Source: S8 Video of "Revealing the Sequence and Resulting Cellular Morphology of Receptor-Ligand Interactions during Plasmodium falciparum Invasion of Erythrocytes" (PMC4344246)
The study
The authors film cultured blood-stage malaria parasites as mature infected cells (schizonts) rupture and release merozoites, the small forms that infect red blood cells (erythrocytes). They block individual parasite-host interactions or parasite functions, and score contact, deformation of the erythrocyte, entry and later erythrocyte shape.

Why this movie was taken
It is the test of the parasite's actin-myosin motor. Purified schizonts of the W2mef strain were treated with cytochalasin D, an inhibitor of actin polymerisation (1 µg/mL in the methods); the target erythrocytes were untreated. Single brightfield view at 37°C of a settled layer of cells, with no fluorescent marker. The caption gives 4 frames per second. The printed clock runs from about -10 s to 3 min; what time zero marks is not stated. No scale bar is visible in the frames supplied.

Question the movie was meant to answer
When parasite actin polymerisation is inhibited, how do released merozoites behave on the erythrocytes they contact, and what happens to the shape of those erythrocytes over time?

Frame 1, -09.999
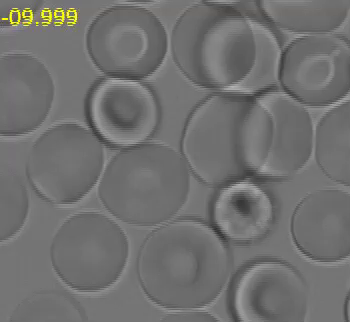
The infected cell in this field is a mature schizont, still intact: it is small and rounded, with lumpy contents that are probably packed merozoites around a dark mass of haemozoin, the crystal left from haemoglobin digestion. It touches several erythrocytes, so released merozoites would have targets within a cell's width. Those neighbours are smooth-edged, some with the central dimple of a biconcave disc and some more cupped, such as the compact, thick-rimmed cell in the close-up. None shows spikes or an attached merozoite, which makes this the baseline for later shape change.

From other work, a merozoite attaches, often deforms the erythrocyte strongly, turns its apical end to the membrane and releases proteins from its rhoptries and micronemes. The RON complex, inserted in the host membrane, binds AMA1 on the parasite to form a tight junction, and actin-myosin force drives the parasite through it within tens of seconds. The erythrocyte then commonly shrinks into a spiky echinocyte before recovering.

Cytochalasin D blocks entry in other work while attachment, rhoptry discharge and echinocytosis persist (PMC8184214); the junction may stay incomplete, since treated parasites formed no typical ring of junction proteins (PMC5557482). The test is which steps survive here: contact, deformation, entry or echinocytosis. Rupture has not happened yet, and the drug's effect cannot be judged from this frame.

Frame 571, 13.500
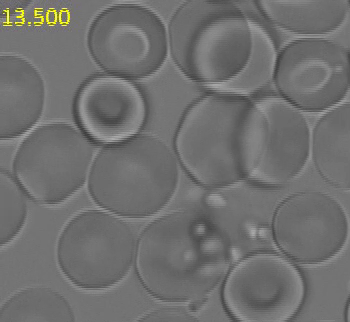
The schizont has ruptured, between clock 0.25 and 0.5 s, so zero probably marks egress. Cytochalasin D did not stop release: within a second the rounded cell is gone and its merozoites lie scattered around dark material, probably the haemozoin-containing residual body. In other work, parasite proteases weaken the enclosing membranes and host cytoskeleton, and pressure and membrane recoil expel the merozoites, so spreading roughly a cell's width need not involve their actin motor.

Merozoites then reach several neighbours. One seen over the erythrocyte above at about 8-9.5 s is no longer there at 13.5 s, suggesting a passing contact or drift. The large erythrocyte beside the rupture site responds more strongly. At about 10.5 s a sharp crease runs from a merozoite at its edge down beside the dimple, and it persists to about 12 s with a dark hollow around the parasite. A line this sharp, ending at a merozoite, is better explained by the membrane folding than by shadow. The parasite is therefore probably deforming its host despite the drug, by adhesion or by residual actin activity. By 13.5 s several merozoites lie there and the crease is no longer distinct, though hollows remain. No entry or spiking is evident yet.

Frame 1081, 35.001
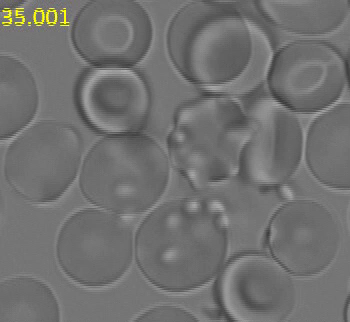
The erythrocyte just above the rupture site has abruptly lost its smooth shape, so merozoites can still trigger a strong host response despite cytochalasin D. Merozoites are over it from about 15-17 s and several are there by 28-31 s, yet its margin stays rounded until 31 s. The margin flattens by about 33 s, and by 35 s the whole cell is puckered and lobed. A change this sudden and cell-wide looks like the onset of echinocytosis, though simultaneous deformation by several attached merozoites could look similar. In other work, echinocytosis is linked to calcium entering through the Rh5-basigin interaction or to rhoptry discharge, neither of which should need the parasite's motor.

The overlapping erythrocyte has developed a ridge, perhaps because its neighbour is pulling on it. The large erythrocyte below lost the last trace of its fold and hollows by about 18 s while still carrying merozoites, so that deformation was reversible. On the cupped cell beside it, one or more merozoites lie over the dimple from about 18 to 25 s and again at about 30-32 s, then are gone, without lasting deformation or spiking. Entry is not evident, as merozoites remain distinct bodies, but their depth cannot be judged.

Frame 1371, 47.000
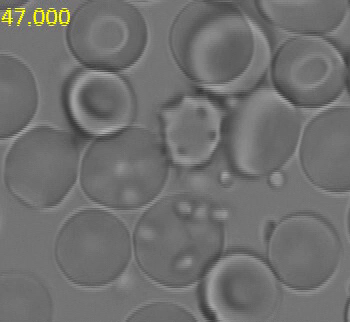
The erythrocyte above the rupture site is now a clear echinocyte, which settles the earlier ambiguity. Its broad puckers sharpen into regular spikes around the margin by 37-39 s, and from about 41 s the cell contracts, losing roughly a quarter of its width by 47 s. Evenly spaced spicules over the whole cell fit a change in its own membrane and cytoskeleton better than separate parasites pulling on it. Calcium entry could drive potassium and water loss, but rounding up from a disc would also narrow the outline, so volume loss is unproven. As this cell draws away, its neighbour's ridge softens only by 47 s.

The large erythrocyte below folds again under its merozoites. At 42 s a sharp crease runs across its face between a merozoite near the upper edge and a second one lower down; it relaxes within a second, returns at 44 s and recurs, anchored on the upper parasite, at 45-46.5 s. Treated merozoites therefore still bend the host membrane repeatedly, which is notable because actin-1-null merozoites barely deform erythrocytes in other work (PMC5557482); adhesion alone or incomplete inhibition could explain it. The cell returns to a smooth outline each time and does not spike, so deformation isn't enough to trigger echinocytosis, at least so far. No entry is visible, consistent with a blocked motor.

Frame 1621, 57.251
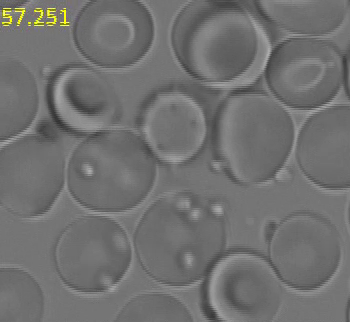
The echinocyte is moving from a coarse, spiky form toward a compact sphere, probably a sphero-echinocyte. Its marginal spikes shorten steadily from 47 s until only fine scalloping remains at 57 s, yet its outline does not widen and no dimple returns, so this isn't recovery to a disc. The small dark spots on its face fade as the marginal spikes shorten, suggesting that they are spicules seen end-on rather than attached merozoites. In other work, spicules shrink like this as ion and water balance or membrane area changes; the cause here isn't visible.

The large erythrocyte shows one last crease at about 48.5 s, running inward from its upper merozoite, which fades at 49 s and is gone by 50 s. From then its four merozoites hold nearly fixed positions on a smooth face, and one on the adjacent smooth cell settles from about 48.5 s, consistent with firm adhesion. Others roam: one slips from the large erythrocyte onto its neighbour between 50 and 52 s, probably by diffusion or flow over weak contacts. Neither group visibly enters. Folding has stopped although attachment continues, so membrane bending and adhesion are separable here, and neither has yet produced echinocytosis on these cells.

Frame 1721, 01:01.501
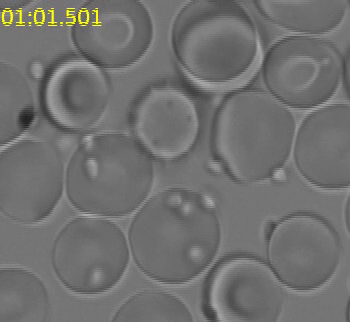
The echinocyte is holding its compact, finely scalloped form, with neither recovery nor renewed spiking, so its shape change has slowed. Elsewhere, the parasites are still moving on the erythrocytes' surfaces rather than entering.

On the smooth cell beside the echinocyte, the settled merozoite changes from a compact spot to an elongated profile at about 59 s and keeps it. It has probably tipped from end-on to side-on while staying attached, since it shifts little. Whether this is apical reorientation can't be judged, and the host forms no indentation or spikes. A second merozoite on this cell moves to its margin.

On the large erythrocyte, the upper three merozoites keep their arrangement and appear to turn slightly with the host, which supports firm adhesion. The fourth slides further toward the margin, so my earlier "nearly fixed" doesn't hold for it.

The cupped cell tilts to show its dimple more face-on, while the probable residual body drifts away. Both look like passive motion, as the cell remains smooth despite a merozoite close by.

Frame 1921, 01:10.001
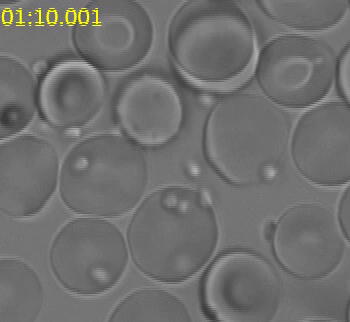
The echinocyte remains a compact spheroid: its last fine scallops are fainter, its width has barely changed and no dimple has returned. It also drifts away from its neighbours, so nothing visibly anchors it. The lasting roundness suggests lost volume or membrane area, though outline alone can't separate these.

Merozoites still bind without visibly entering. The one on the smooth cell beside the echinocyte stays put but turns from elongated back to compact between 64 and 66 s. That corrects my suggestion that its side-on posture was lasting: it is probably pivoting on its attachment, and this compact view isn't shrinkage into an invasion pit.

Its former companion moves off the cell's margin, passes over the edge of the cupped cell at about 67 s and returns to the gap; another leaves the once-folded cell by 66 s. Such reversible contacts fit weak adhesion. On the large erythrocyte, the upper trio persists, while the fourth shifts and blurs, probably from a change in height rather than entry. These hosts stay smooth.

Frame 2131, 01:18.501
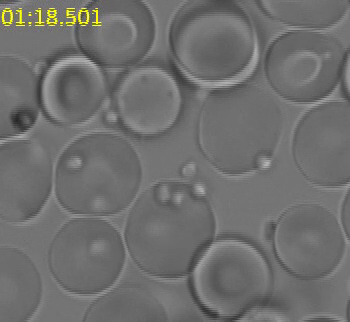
The echinocyte stays a compact, nearly smooth spheroid, with no widening or dimple to suggest recovery; a few pinpoint spots on its face may be residual spicules. A merozoite now comes into clearer view at its edge, beside the cupped cell, and holds nearly the same position relative to it from 71 s as the cell drifts. That parasite is probably attached outside, as expected if binding outlasts a failed entry, but the narrow gap could also trap it.

Firm attachment shows elsewhere too: the upper trio travels with the large erythrocyte, and one merozoite stays at the once-folded cell's margin as that cell moves and rounds up. These hosts remain smooth. By contrast, the large erythrocyte's fourth merozoite moves away from the lower margin toward the middle, and another roams across the junction between two smooth cells. Such back-and-forth movement fits weak adhesion and diffusion or flow, without needing an actin motor. No entry is visible.

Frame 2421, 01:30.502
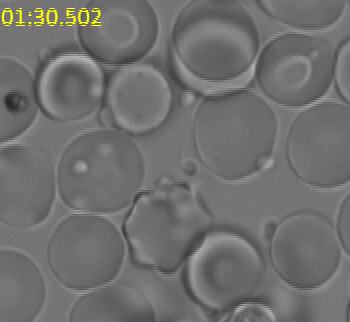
The large erythrocyte that carries the trio of merozoites has now begun echinocytosis, so prolonged attachment can be followed by spiking after all. Its outline turns slightly angular by about 86 s, puckers around much of the margin by 88 s, and is broadly scalloped by 90 s. The edge beside the trio may distort slightly earlier, but the response is then cell-wide, as expected if a local trigger spreads through the host's ions or cytoskeleton.

The trio had been in place for over a minute, whereas the first erythrocyte spiked within about 18 s of merozoites appearing over it. A later step, perhaps rhoptry release or Rh5-basigin binding, therefore probably sets the timing rather than adhesion itself. The trigger need not be the trio, however: a blurred bright body becomes plain just beside it from about 83 s, only seconds before the outline changes, and it may be a newly arrived merozoite lying out of focus, though a local bulge of membrane could look similar. The trio lies at the distorted margin with no visible entry, consistent with a blocked motor uncoupled from the host response, though puckering now obscures their outlines.

The first echinocyte stays compact. The smooth cell beside it keeps one merozoite attached while another roams, and remains smooth.

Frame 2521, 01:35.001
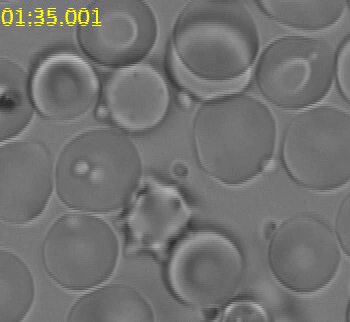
The second echinocyte now goes from broad scallops to sharp spikes and contracts abruptly. Its projections sharpen by about 92 s, its outline narrows by roughly a quarter, mostly between 92 and 93.5 s, and the shape then changes little. The first echinocyte spiked and contracted in the same order but more slowly, which supports a shared host response once triggered. Ion and water loss after calcium entry could drive it, though a flat disc drawing into a thicker body would also look narrower.

The cupped neighbour, flattened where it pressed against this cell, rounds up and moves toward it, probably elastic recoil into freed space or adhesion. The trio can no longer be told apart from spikes, so entry can't be judged there.

On the smooth cell beside the first echinocyte, one merozoite stays fixed, another roams toward it, and a third crosses from the margin onto the adjoining erythrocyte by about 94 s. Both hosts stay smooth. The once-folded cell, still carrying its merozoite, looks faintly angular, too slight to call spiking.

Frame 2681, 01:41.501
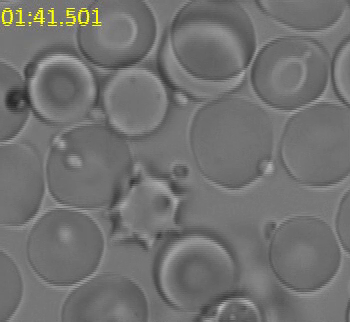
The second echinocyte is holding its contracted, spiky state, and its surface is still refining: between 95 and about 98 s the spikes become narrower and more distinct, with the margin drawn in between them, while overall width barely changes. Its main contraction has therefore ended without dimple recovery or the spike shortening seen in the first echinocyte, which remains compact and nearly smooth.

On the smooth cell beside the first echinocyte, one merozoite keeps its place as the host drifts. Its roaming companion blends with it at about 96 s; by 98 s a merozoite, probably the same one, lies on the far side near the margin. The merozoite that crossed to the adjoining erythrocyte moves inward over its face. This mobility fits weak contacts moved by diffusion or flow, and neither host spikes.

The once-folded cell becomes rounder with its merozoite still at the margin, so its faint angularity wasn't the onset of echinocytosis. No entry is visible, consistent with a blocked motor, although parasites among the spikes remain unresolvable.

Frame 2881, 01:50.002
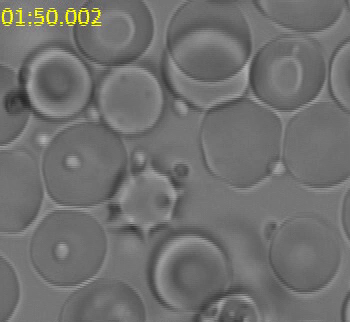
The second echinocyte keeps its long spikes while its body becomes rounder. Between 101 and 106 s the margin between spikes fills out, but its lowest spike is about as long at 110 s as at 106 s, the body does not narrow and no dimple returns. So the spike shortening that smoothed the first echinocyte, which remains spheroidal, has not clearly begun here.

A bright, oval body becomes distinct at the tip of an upper spike from about 104 s. It is probably a merozoite, possibly one of the trio carried out as the spike formed, and it is still outside the host. A second, round body beside the cell has kept its place since about 92 s while the echinocyte shifted, so it is probably fixed to the dish rather than to this cell. It seems to be the merozoite that had left the once-folded cell and wandered up to this one before settling. Persistence outside a spiked host fits a blocked motor, but the dark spot on the face could be a spicule or a parasite.

On the smooth cell beside the first echinocyte, the roaming merozoite slips over the margin and lies free in the gap by 110 s, while its companion stays attached, pivoting slightly. The once-folded cell flattens against its neighbours with its merozoite caught between two cells, which looks like crowding rather than echinocytosis.

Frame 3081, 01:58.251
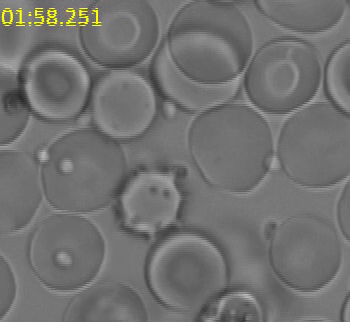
The second echinocyte is progressing from long spikes toward a compact body with finer projections. Its lower spikes shorten from about 112 s, and by 117 s small bumps ring the margin while overall width changes little and no dimple returns. At the same time, two smaller spots replace the single dark spot on its face. This favours spicules seen end-on over a parasite, though rotation could have brought different ones into view. The sequence increasingly resembles the first echinocyte's, consistent with a shared host programme of membrane and volume change.

The oval body at its upper edge fades while still outside the outline, so it probably detached or left focus rather than entering. The round body nearby still doesn't move, and an upper spicule now reaches close to it, so their contact looks incidental.

The free merozoite meets the smooth cell's margin again by about 112 s and stays there, so detachment was reversible, although the neighbouring cell may be trapping it. Its companion and the merozoite on the adjoining erythrocyte hold their places. Neither host spikes, and no entry is visible, as expected with a blocked motor.

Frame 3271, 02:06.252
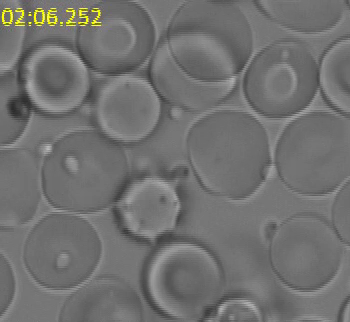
The second echinocyte is slowly smoothing without recovering. Its marginal bumps become lower and less regular by 126 s, while its width hardly changes and no dimple returns. Of the paired spots on its face, one slides to the rim from about 122 s and sits there at 126 s, so the cell is rotating and the spots are probably spicules that travel with its surface. The first echinocyte remains compact, so neither host shows reversal within this period.

The round body keeps its fixed place while the second echinocyte shifts beside it, which again suggests that it is held by the dish. From about 122 s a blurred body hovers just above this cell, perhaps the oval merozoite out of focus; if so, it detached rather than entered.

On the smooth cell beside the first echinocyte, the attached merozoite turns from compact to elongated by about 121 s and stays so, again pivoting in place without an indentation or host spiking. The merozoite between the first echinocyte and the cupped cell now follows the cupped cell more closely, so my inference that it was attached to the echinocyte looks weaker. No entry is visible, consistent with a blocked motor.

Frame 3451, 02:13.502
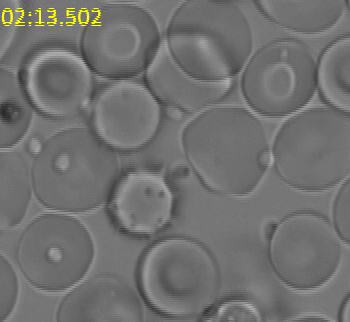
A merozoite is now engaging the cupped cell closely enough to coincide with local host deformation. It sits in the gap beside the first echinocyte until about 131 s. By 132.5 s the cupped cell's nearest margin flattens and distorts, and at 133.5 s the parasite lies against that edge, partly overlapping it. This probably reflects stronger adhesion, with parasite contact bending the membrane. Squeezing against the echinocyte could also do it, and one second of overlap isn't evidence of entry.

The once-folded cell may be starting to change too. Its visible merozoite still lies where it meets its neighbour, but the margin on the opposite, free side, close to the merozoite that appears fixed to the dish, becomes slightly stepped and shaded from about 131 s. Crowding can't flatten an edge that touches no cell, so this may be early buckling, though a tilt could look similar.

The other contacts remain external or ambiguous. The merozoite on the smooth cell below swings through several orientations without shifting far, so its attachment permits pivoting. The second echinocyte's paired spots both lie clear of the rim again by 133 s, as expected if the cell is rotating. Neither echinocyte regains a dimple.

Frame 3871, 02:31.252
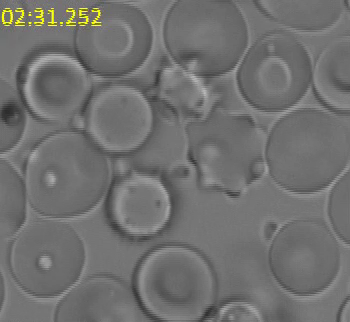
Two more erythrocytes now undergo echinocytosis, so parasites can still trigger this response more than two minutes after egress. The cell wedged partly beneath its neighbour has had a merozoite in the notch at its lower edge since about 90 s. Its margin puckers by about 138 s, dark hollows appear on its face by 142 s, and by 151 s it has crumpled and contracted out of the overlap. The once-folded cell starts at about the same time but advances more slowly: its free margin is clearly stepped by 135 s, a second dent appears by about 142 s, and spikes ring much of the cell by 148 s.

That cell's visible merozoite had stayed at its margin for over a minute and remains a distinct body there, with no visible entry. Buckling is first clear on the opposite side, beside the merozoite that appears fixed to the dish, so either the response spread through the host or that second parasite was the trigger.

The second echinocyte rounds and loses most of its marginal bumps by 151 s, approaching the first one's spheroid form. The cupped cell stays smooth, its dent having relaxed as the merozoite moved back into the gap, so local deformation led to no spiking. The smooth cells with attached merozoites also remain unspiked, again separating attachment from triggering.

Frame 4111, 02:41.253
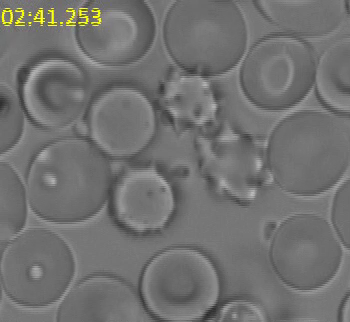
The two newer echinocytes are passing from coarse puckers to cell-wide spiking, the same order as the first two, which supports a shared host programme. The wedged cell goes from an elongated, crumpled form to a rounder body: dark spots, probably spicules seen end-on, appear on its face by about 156 s, and short spikes surround it by 161 s. The once-folded cell lags: folds spread over its formerly flat face by 156 s, then one side draws in between 159 and 161 s, as expected if contraction follows spiking. Its merozoite remains outside at the margin, with no visible entry.

The second echinocyte shows marginal bumps again from about 153 s, so my claim that it was approaching the first one's smooth form was premature; rotation or focus may have hidden them.

The cupped cell develops a bright spot at the rim facing the first echinocyte, and its dimple opens toward it by 161 s. A merozoite or a local fold could explain this, and the cell isn't spiking.

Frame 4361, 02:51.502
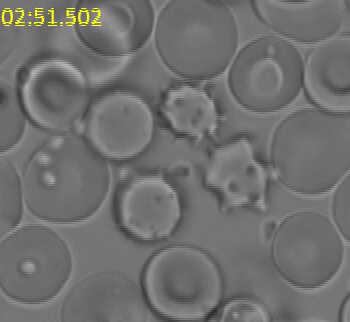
The once-folded erythrocyte is completing its change from a folded sheet to a compact, spiked echinocyte. Its trailing fold draws in between about 163 and 166 s, then dark spots, probably spicules seen end-on, appear on its face; after that its shape changes little. The wedged cell keeps its spikes and size, with no further marked contraction. So both follow the sequence of the first two echinocytes, probably as membrane, cytoskeleton and ion balance change throughout the host. The merozoite beside the once-folded cell stays outside, although it now lies between that host and a smooth neighbour, so either cell could be holding it.

On the smooth cell beside the first echinocyte, a second merozoite moves inward from the margin by about 168 s and a third appears near it by 170 s, while the original stays put. The third may have come from the cupped cell, whose bright spot fades by about 164 s, just before an extra body appears in the gap. Three contacts still trigger no spiking, and no entry is visible.

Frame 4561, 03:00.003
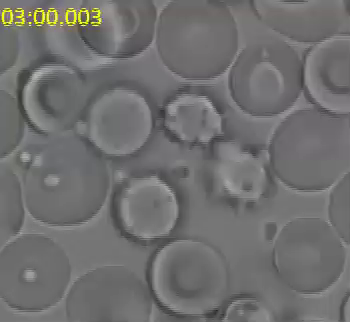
The once-folded erythrocyte is still rounding up, so my earlier "completing" was premature. It holds its angular, spiked form until about 176 s, then blurs and narrows by 180 s; contraction probably contributes, but lifting or tipping could produce the same outline. Its merozoite stays distinct at the margin until 178.5 s, then merges with the host's edge, which is too unclear to call entry. The wedged cell keeps its spikes while its face spots shift, so it is probably rotating.

On the smooth cell beside the first echinocyte, the third merozoite moves around the second to the side margin between 174 and 176 s, again fitting weak adhesion, while the original stays attached and pivots. The cell remains unspiked.

By 3 min, four erythrocytes have become echinocytes and none has regained a dimple, with no entry visible. With actin polymerisation inhibited, merozoites therefore apparently still trigger the host response without visible entry. Recovery often takes several minutes in other work, so this clip cannot show whether the drug prolongs echinocytosis.

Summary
A mature schizont ruptured at about 0.25-0.5 s, so cytochalasin D did not prevent release of merozoites. Some merozoites then wandered over or between erythrocytes, consistent with weak contacts moved by diffusion or flow, while others held their place and pivoted. One large erythrocyte folded under its merozoites: sharp creases ended at parasites at about 10.5-12 s and repeatedly at 42-49 s, and each time the cell smoothed again.

Four erythrocytes became echinocytes, starting at about 32-35, 86-90, 138 and 135-142 s. Each puckered widely, spiked and narrowed, a repeated order that suggests a host programme of cytoskeletal, membrane and ion changes once triggered. Spicules on the first shortened from 47 s, leaving a spheroid whose width stays almost constant from 55 s to the end; the second became finer-spiked and rounder. None regained a dimple by 3 min, and no entry was visible. In other work, cytochalasin D leaves attachment, rhoptry discharge and echinocytosis intact while blocking entry (PMC8184214). Motor-independent signals, such as Rh5-basigin-linked calcium entry or rhoptry release, could therefore explain spiking here.

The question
The movie largely answers. Treated merozoites still contact, adhere to and locally fold erythrocytes, and nearby erythrocytes become echinocytes without visible parasite entry. The clearest case is the large cell: creased at 42 s, carrying merozoites at 61.5 s, spiked at 95 s and still compact at 180 s. In the study's untreated movie of the same strain, labelled entries begin about half a minute after release and echinocytosis at about 58 and 71 s, so entry is the step missing here.

Folding and lasting adhesion both occurred well before spiking, or without it, so neither alone is sufficient. Brightfield cannot exclude entry where spikes hide parasites. Echinocytosis lasts to the end without recovery, but an untreated 3D7 erythrocyte in the same study also became a compact spheroid and stayed so at 180 s. Neither the smooth spheroid nor its persistence over this time can be credited to the drug.

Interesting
1. Trigger delay varies. Spiking followed the first lasting merozoites within about 18 s on one erythrocyte, but took over a minute on another; two others carried parasites yet stayed smooth. In other work about 60% of merozoites attaching for over 30 s under this drug triggered echinocytosis (PMC8184214), so failures are expected. Merozoite secretion or host sensitivity may differ, and a late arrival may have triggered the slow cell: a blurred body appeared beside the trio about 3 s before it changed. Calcium imaging with rhoptry-secretion reporters could separate these.

2. Creases appeared although the motor should be blocked, whereas actin-1-null merozoites barely deform erythrocytes (PMC5557482). The folds are clear; whether adhesion alone or residual actin makes them is a guess. A dose series, or the same filming with actin-null parasites, could test it.

3. Two small bodies hold their field positions while cells drift, one from about 40 s and one from about 92 s, to the end. Each can probably be followed back to a free, bright merozoite that darkened as it settled, so they are probably parasites stuck to the dish. The second lies beside the once-folded cell's margin where its buckling began, and may have contributed to it. A parasite surface label and varied dish coatings would test this.

